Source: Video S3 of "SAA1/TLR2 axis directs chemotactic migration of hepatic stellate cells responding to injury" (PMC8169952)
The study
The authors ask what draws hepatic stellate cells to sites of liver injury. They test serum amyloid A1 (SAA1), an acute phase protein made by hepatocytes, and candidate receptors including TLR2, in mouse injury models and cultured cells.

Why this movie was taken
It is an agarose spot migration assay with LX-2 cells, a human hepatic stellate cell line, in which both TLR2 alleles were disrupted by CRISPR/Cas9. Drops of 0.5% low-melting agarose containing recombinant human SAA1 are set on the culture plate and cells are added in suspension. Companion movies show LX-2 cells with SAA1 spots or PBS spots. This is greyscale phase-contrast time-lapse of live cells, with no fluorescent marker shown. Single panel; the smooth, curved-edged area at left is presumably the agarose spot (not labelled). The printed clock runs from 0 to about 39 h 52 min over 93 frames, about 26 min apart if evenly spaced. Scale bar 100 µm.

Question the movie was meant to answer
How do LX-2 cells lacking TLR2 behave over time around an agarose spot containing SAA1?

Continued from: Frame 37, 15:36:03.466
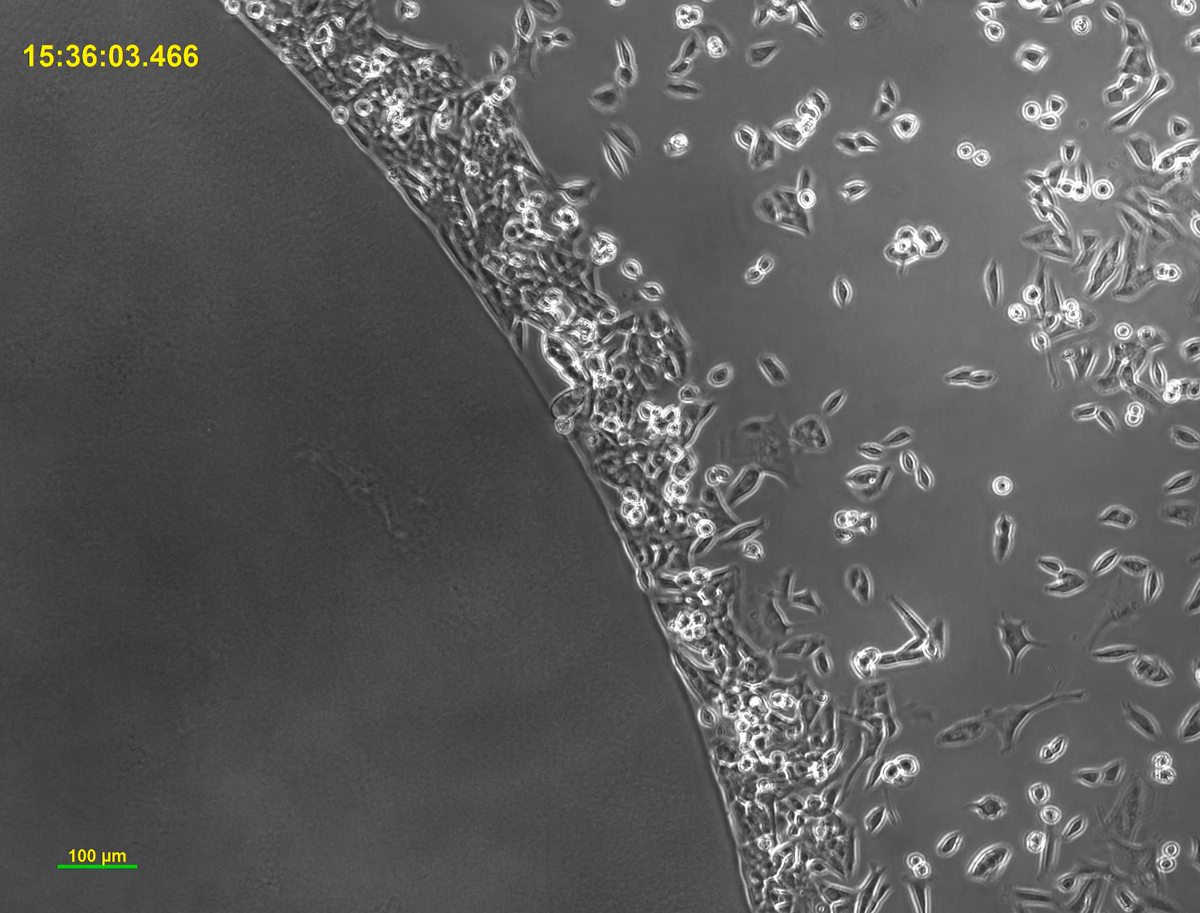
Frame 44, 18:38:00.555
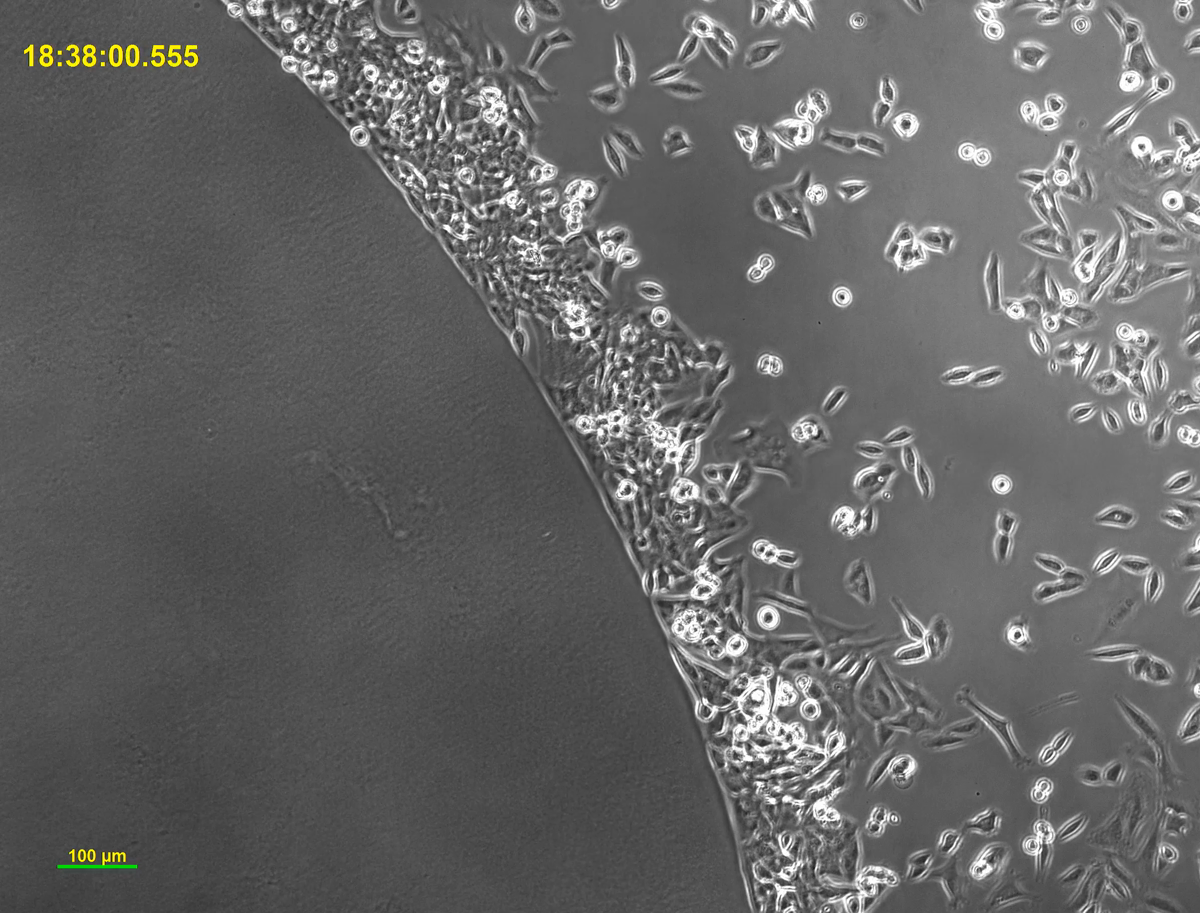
The TLR2-null cells are pushing the rim outward again while continuing to divide. The upper bulge, which I described as stalled, moves its edge a few tens of micrometres onto open plastic. Beside the lower lobe, thin cells spread into a loose sheet and reach cells already on the plastic. Crowding, proliferation and free space could drive this expansion, which still leads away from SAA1.

Farther out, a branched cell draws its body out of its long process, leaving the process behind as a pale remnant, probably retraction fibres or shed cytoplasm, and becomes a differently oriented spindle. Adhesion release and contraction thus work without TLR2.

A star-shaped cell rounds by 16:28 and is a doublet at 17:20, but then looks like one blebbing body, so failed cytokinesis or overlapping daughters are possible. Two other spindles round up or pair, which fits mitosis.

At the gel foot, the cell that had pulled back spreads again: its bright edge thins from about 16:02 and reaches the gel once more at about 17:00. Detachment there was reversible, and the layer is again continuous though very thin. No cell visibly enters the spot.

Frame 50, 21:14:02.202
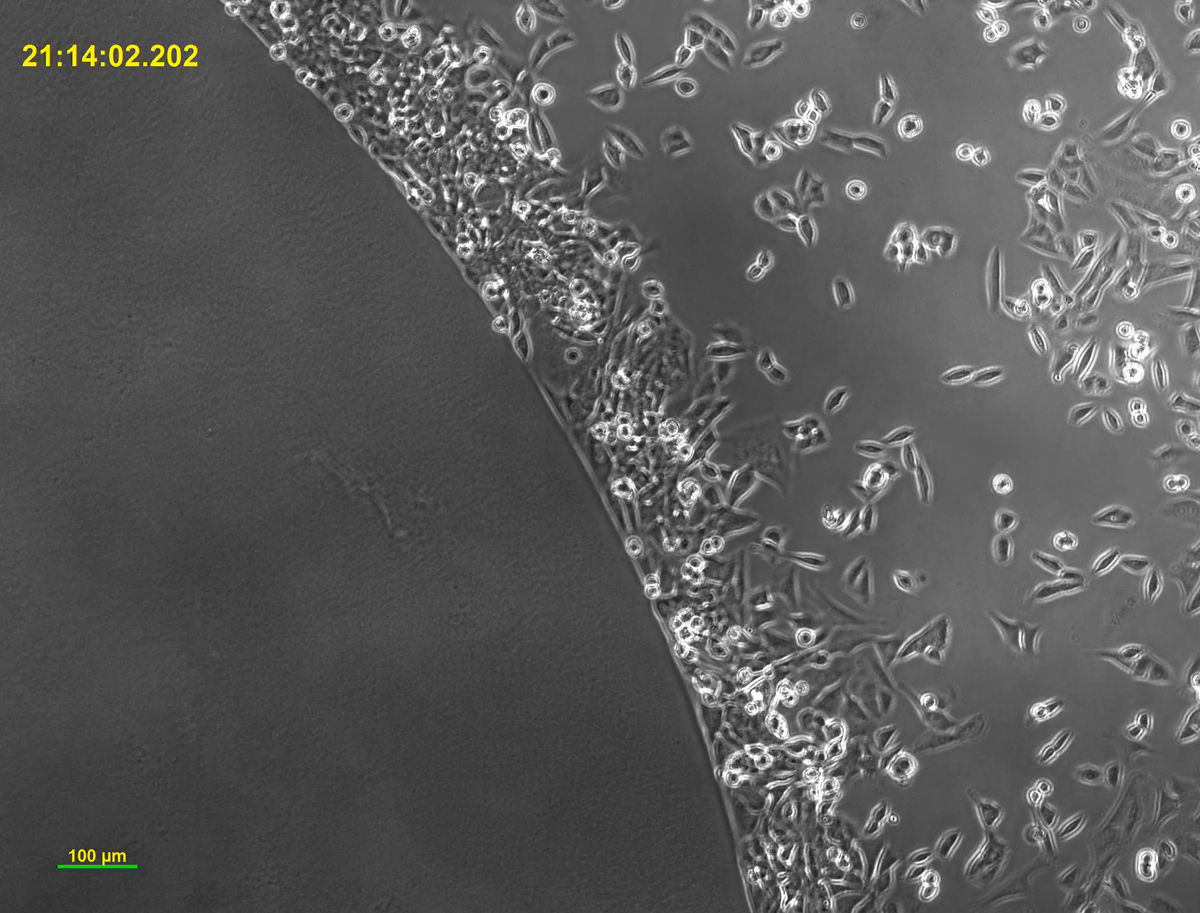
The TLR2-null cells keep dividing while the stacked rim loosens into spread cells. The spindle that had just withdrawn its process rounds up within 26 minutes, stays round through 19:56 and is a doublet by 20:22, strong evidence for mitosis. I had used that withdrawal as evidence for crawling machinery; it may instead have been partly preparation for division. Another cell beside the lower sheet rounds and pairs over a similar period, so proliferation does not need TLR2. The star-shaped cell that had looked like one blebbing body flattens again and by about 20:48 shows a straight bright cleft across it, so it probably did produce two daughters that stayed pressed together.

In the lower lobe, a compact bright clump breaks into chains and partial rings as more flat cells become visible around it. Bright groups on the upper flank also disperse, probably as stacked cells gain access to plastic. Nearby, three clustered spindles draw into a broad triangle touching the sheet's tip.

The upper bulge makes little net advance: its cells become more parallel and its front looser. Round cells dot the gel margin, but none visibly crawls into the SAA1 spot.

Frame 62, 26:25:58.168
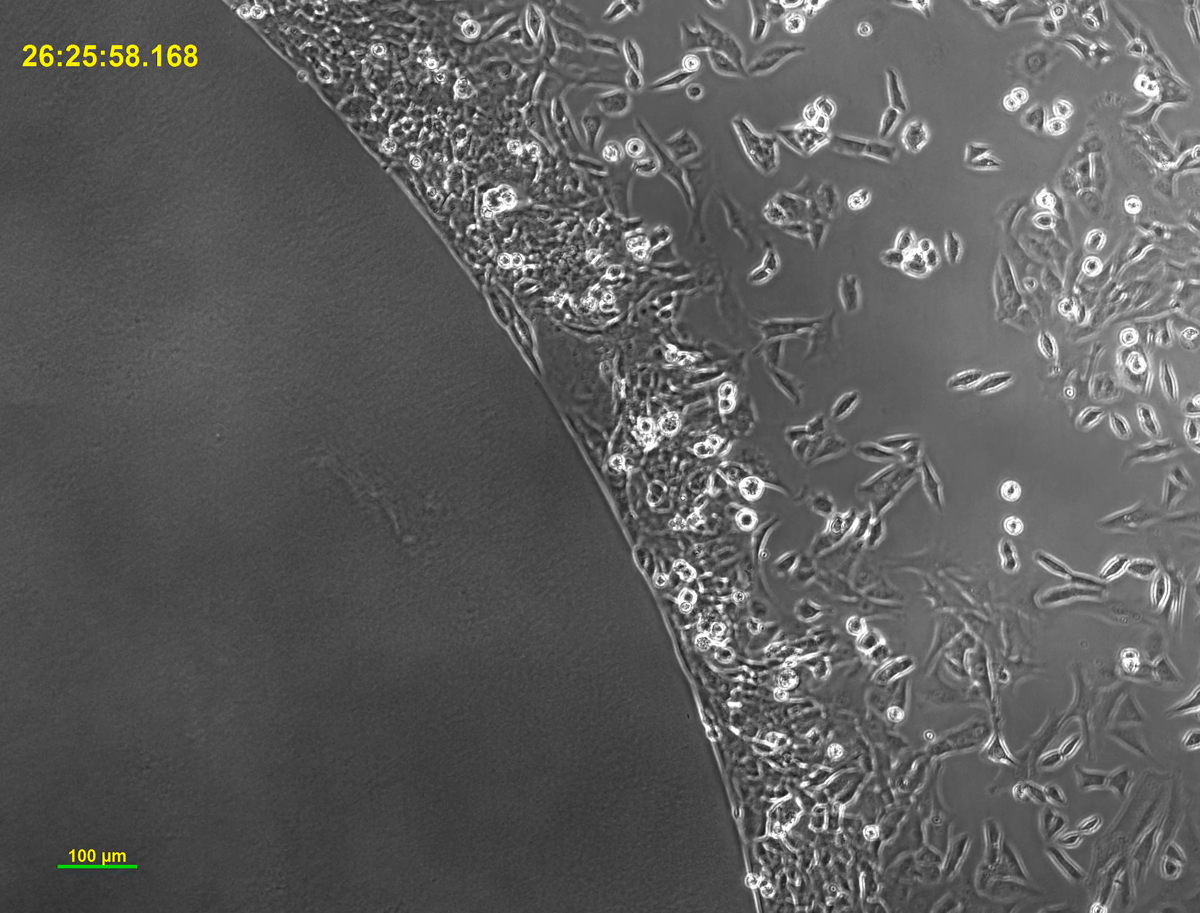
The TLR2-null cells are extending the lower sheet by spreading, crawling and dividing. Thin cells join the broad triangle at its tip, and by 26:26 the loose front lies tens of micrometres farther out on the plastic. Behind it, cells round up from about 23:50, and bright pairs appear by 26:26, probably daughters. Slender cells also spread from the upper bulge's outer flank, again away from SAA1.

The pair born on open plastic at 04:20 now re-enters division: one member is round by 24:42 and a doublet at 25:34, and the other has rounded by 26:00. That gives a cell cycle of about 21 hours without TLR2. Two doubtful earlier divisions also resolve, since the star-shaped cell has separated into two cells by about 22:06 and the old doublet near the rim shows two adjoining cells. The cell beside the dividing pair has stayed round since about 02:10, so it is probably arrested, dying or poorly attached; rounding alone is not proof of mitosis. Another long-rounded cell flattens by 23:50 and bridges two small groups.

A smooth area persists at the gel foot below the upper bulge. Its surface is grainier than bare plastic, so it is probably a very thin, broad cell. Fewer round cells dot the gel edge, but none visibly enters the spot.

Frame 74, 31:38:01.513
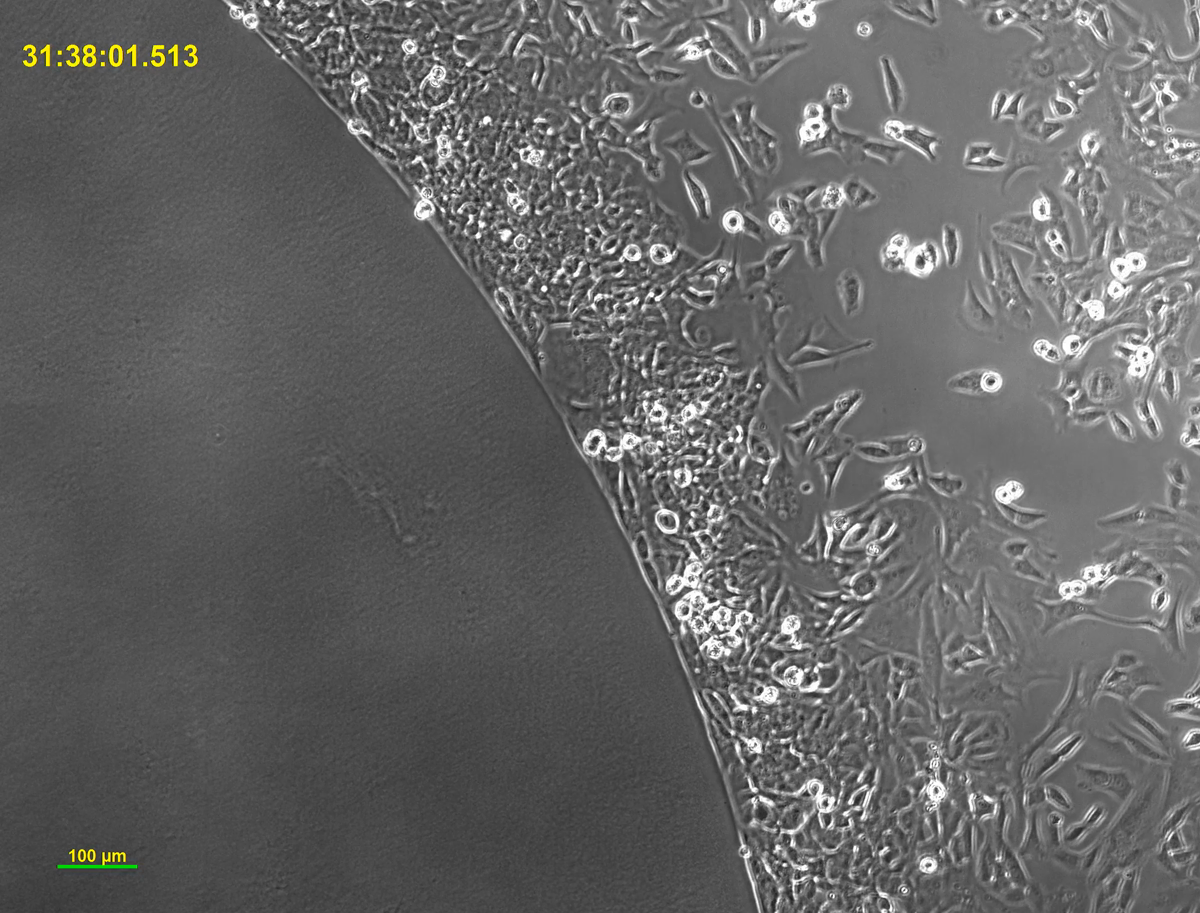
The TLR2-null cells are filling gaps more than advancing, joining the lower lobe and outer sheet into a nearly continuous layer. Bright pairs behind the front are largely replaced by flat, elongated cells by 27:18, probably daughters re-spreading. Another rounded pair in the sheet appears by 28:10 and is gone by 29:02, so cells probably re-attach quickly after mitosis. Beside the lobe, elongated cells splay around a common point, perhaps pulled into line by shared tension. The upper bulge becomes more compact as bright clumps disperse, but its edge moves little.

On open plastic, the long-rounded cell I thought was arrested or dying looks like a doublet at 31:38. A much-delayed division would revise that reading, though blebbing could look the same.

New round cells gather at the gel foot, some probably mitotic in the crowded layer, but none crosses. After nearly 32 hours the spot stays empty, despite working adhesion, motility and division; only the companion movies can tie that to TLR2.

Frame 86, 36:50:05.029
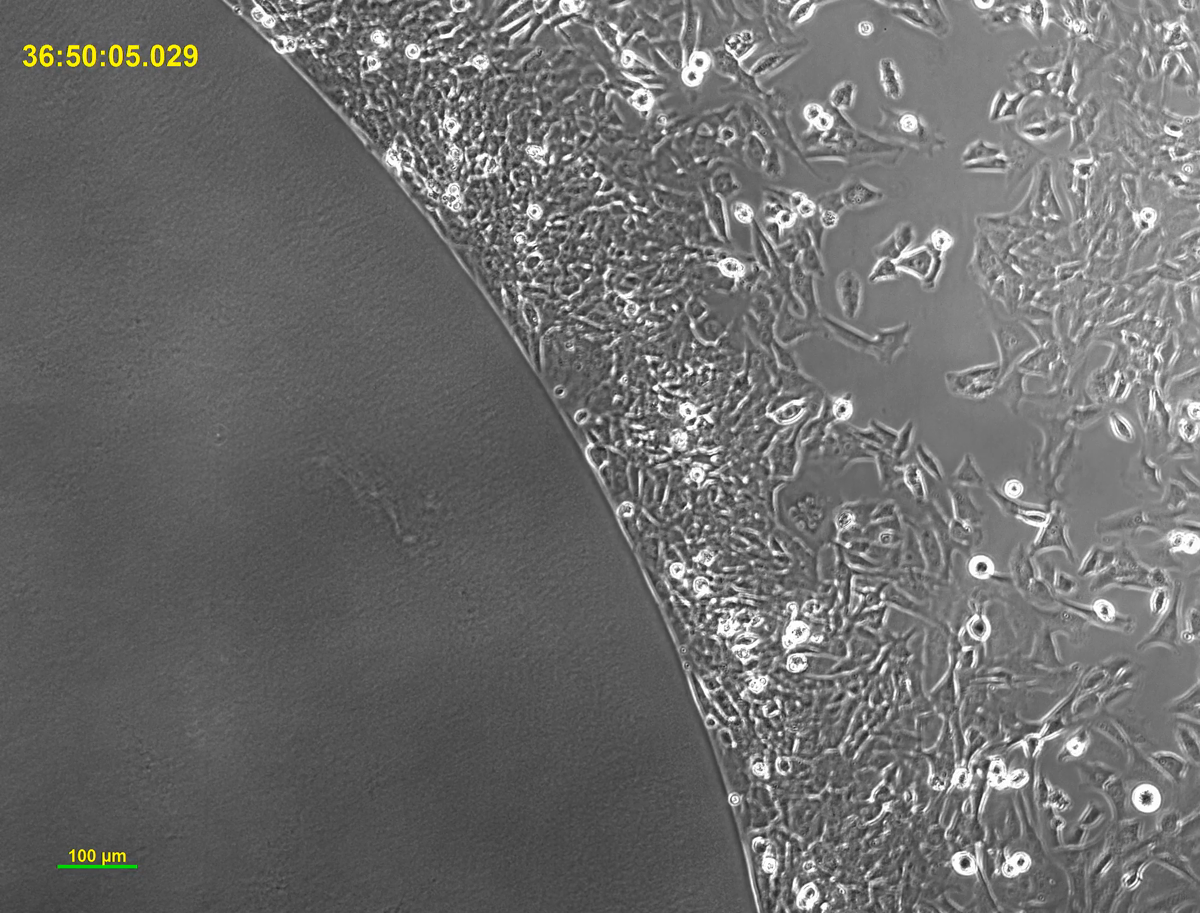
The TLR2-null cells are closing the remaining open plastic by filling in from both sides. Between the upper bulge and lower lobe, flat cells thicken the rim into a more continuous layer, while the distant population becomes a nearly confluent sheet. Spreading and division near the gel and far from it alike suggest general growth and contact-guided packing, not a pull by SAA1. The thin area at the gel foot becomes more granular, with small rounded bodies visible in it, which fits one very broad cell more than a gap being filled. The splayed pattern beside the lobe breaks up by about 33:20, so any shared tension was temporary. A very thin area with a cluster of rounded bodies at its centre persists there; it is the broad cell that left the rim early on, which has not visibly divided since.

Two bright round cells in the outer sheet at 34:14 are each a doublet in the same place at 34:40, so mitosis is likely. A row of rounded cells on open plastic has flattened by 34:14. The long-rounded cell is not among them: its two bodies remain round until one draws out and attaches at about 35:58, while the other stays round. At least part of that cell was therefore still alive.

Round cells still dot the gel edge, but none visibly enters the spot.

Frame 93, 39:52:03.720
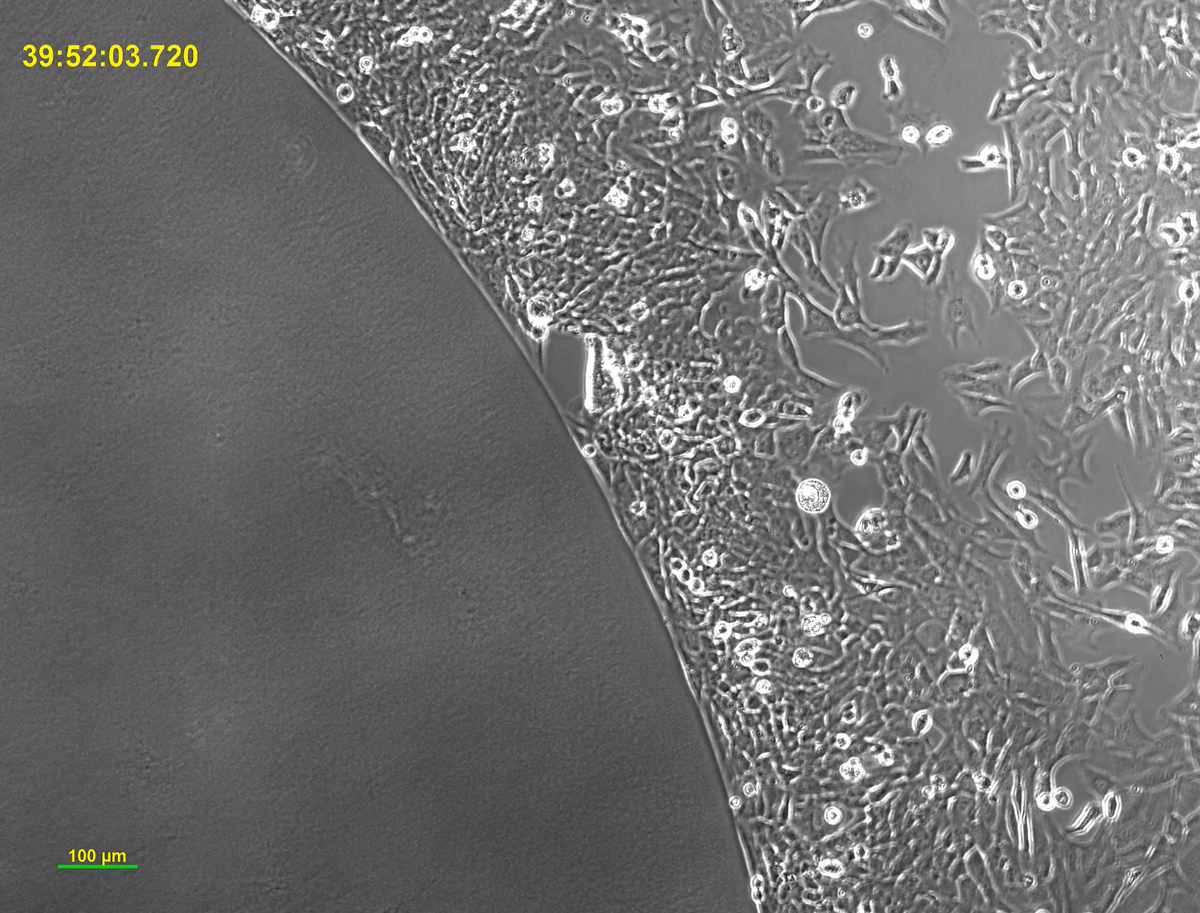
The TLR2-null cells at the gel foot pull back abruptly. Within the last 26 minutes the very broad, thin cell below the upper bulge detaches and recoils outward by about 50 µm along roughly 100 µm of the gel edge, leaving a smooth bare gap and a thick, bright, granular strip. This repeats the retraction seen in the same place at about 14:18, so weak adhesion at the gel foot probably gives way to actomyosin tension there. Rounding for division or the start of death could look the same, and the movie ends before this is settled.

Beside the lower lobe, the other broad cell, with its cluster of rounded bodies, contracts between 37:16 and 37:42, blebs, then becomes a granular sphere about 40 µm across that loses brightness by 39:52, leaving a bare-looking area. Death with swelling is likely, though failed mitosis of an oversized cell is possible. Another large cell in the outer sheet, round for nearly two hours, also blebs at 37:42 but gives several flattening bodies, probably daughters, so blebbing alone does not mean death.

Open plastic keeps narrowing. After almost 40 hours no cell visibly occupies the SAA1 spot, whereas in one companion movie of TLR2-bearing cells the front lies about 300 µm inside the starting edge by this time. Lost attraction to SAA1 would fit.

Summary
Hepatic stellate cells attach through integrins, spread and crawl with actin and myosin, and may steer toward cues such as SAA1. Here the TLR2-null cells began round and barely attached, already piled along the gel foot at 00:00, probably by sliding off the drop. By 06:04 many had flattened into spindles and triangles, and some extended from the rim onto open plastic, away from the gel. By 11:16 one broad-lamella cell had left the band. Spread cells rounded and became pairs from about 04:20 onward, and one such pair divided again about 21 hours later, so division added to the population. The rim became a compact layer by 15:36 and extended a loose sheet by 26:26, while distant groups also expanded; cells and their halos rose from about 40% to almost 90% of the outer plastic. At one stretch of the gel foot a very broad, thin cell pulled back at about 14:18, spread again within three hours, and pulled back once more in the last 26 minutes. Throughout, no cell visibly crawled into the spot.

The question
Around the SAA1 spot, TLR2-null LX-2 cells attach, spread, crawl, probably divide and fill the plastic up to the gel edge, but none visibly crosses it. Frames 06:04, 15:36, 26:26 and 39:52 show this; the bodies over the gel at 00:00 were probably unattached. The two companion movies of TLR2-bearing cells give the contrast. In one, cells reach past the edge by about 03:28 and the front lies roughly 300 µm inside by the end; in the other, cells grow to near confluence but none enters, as here. Neither is labelled in its frames; the first is presumably the SAA1 spot and the second PBS. On that reading, loss of TLR2 makes cells treat an SAA1 spot like an empty one, which fits lost attraction, since in such assays cells lacking the receptor stay outside (PMC5430824). Immobility, slow spreading and lack of growth cannot explain it. One movie per condition, denser cells in the invading movie, a tighter gel edge or a clonal defect still leave room for doubt; re-expressing TLR2 and replicate spots would settle it.

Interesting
1. The same stretch of gel foot is let go twice, at about 14:18 and 39:52, by what looks like one very broad, thin cell each time. This spot may combine weak adhesion with high tension. The retractions are clear; their cause is a moderate-confidence guess. Blebbistatin, traction-force microscopy and paxillin imaging would test it.

2. The rim expands away from SAA1. Crowding, division and free space probably suffice, and the non-invaded companion rim expands in the same direction, which argues against repulsion by SAA1. SAA can stimulate stellate-cell proliferation (PMC4777566), yet these cells divide without TLR2. Tracking cells around SAA1, PBS and empty spots, with and without a division blocker, would separate the causes.

3. A very broad cell that left the rim early carries a cluster of rounded bodies, never visibly divides, then contracts and blebs by 37:42 and becomes a sphere about 40 µm across. The bodies could be several nuclei or vacuoles, so it may be a polyploid cell dying or failing mitosis. At least two earlier doublets that briefly looked like one body later proved to be two cells, so failed cytokinesis is not shown. The shape change is clear, but ploidy is speculative. A histone reporter, propidium iodide and DNA-content cytometry, compared with parental LX-2, would show whether editing or clonal selection matters.

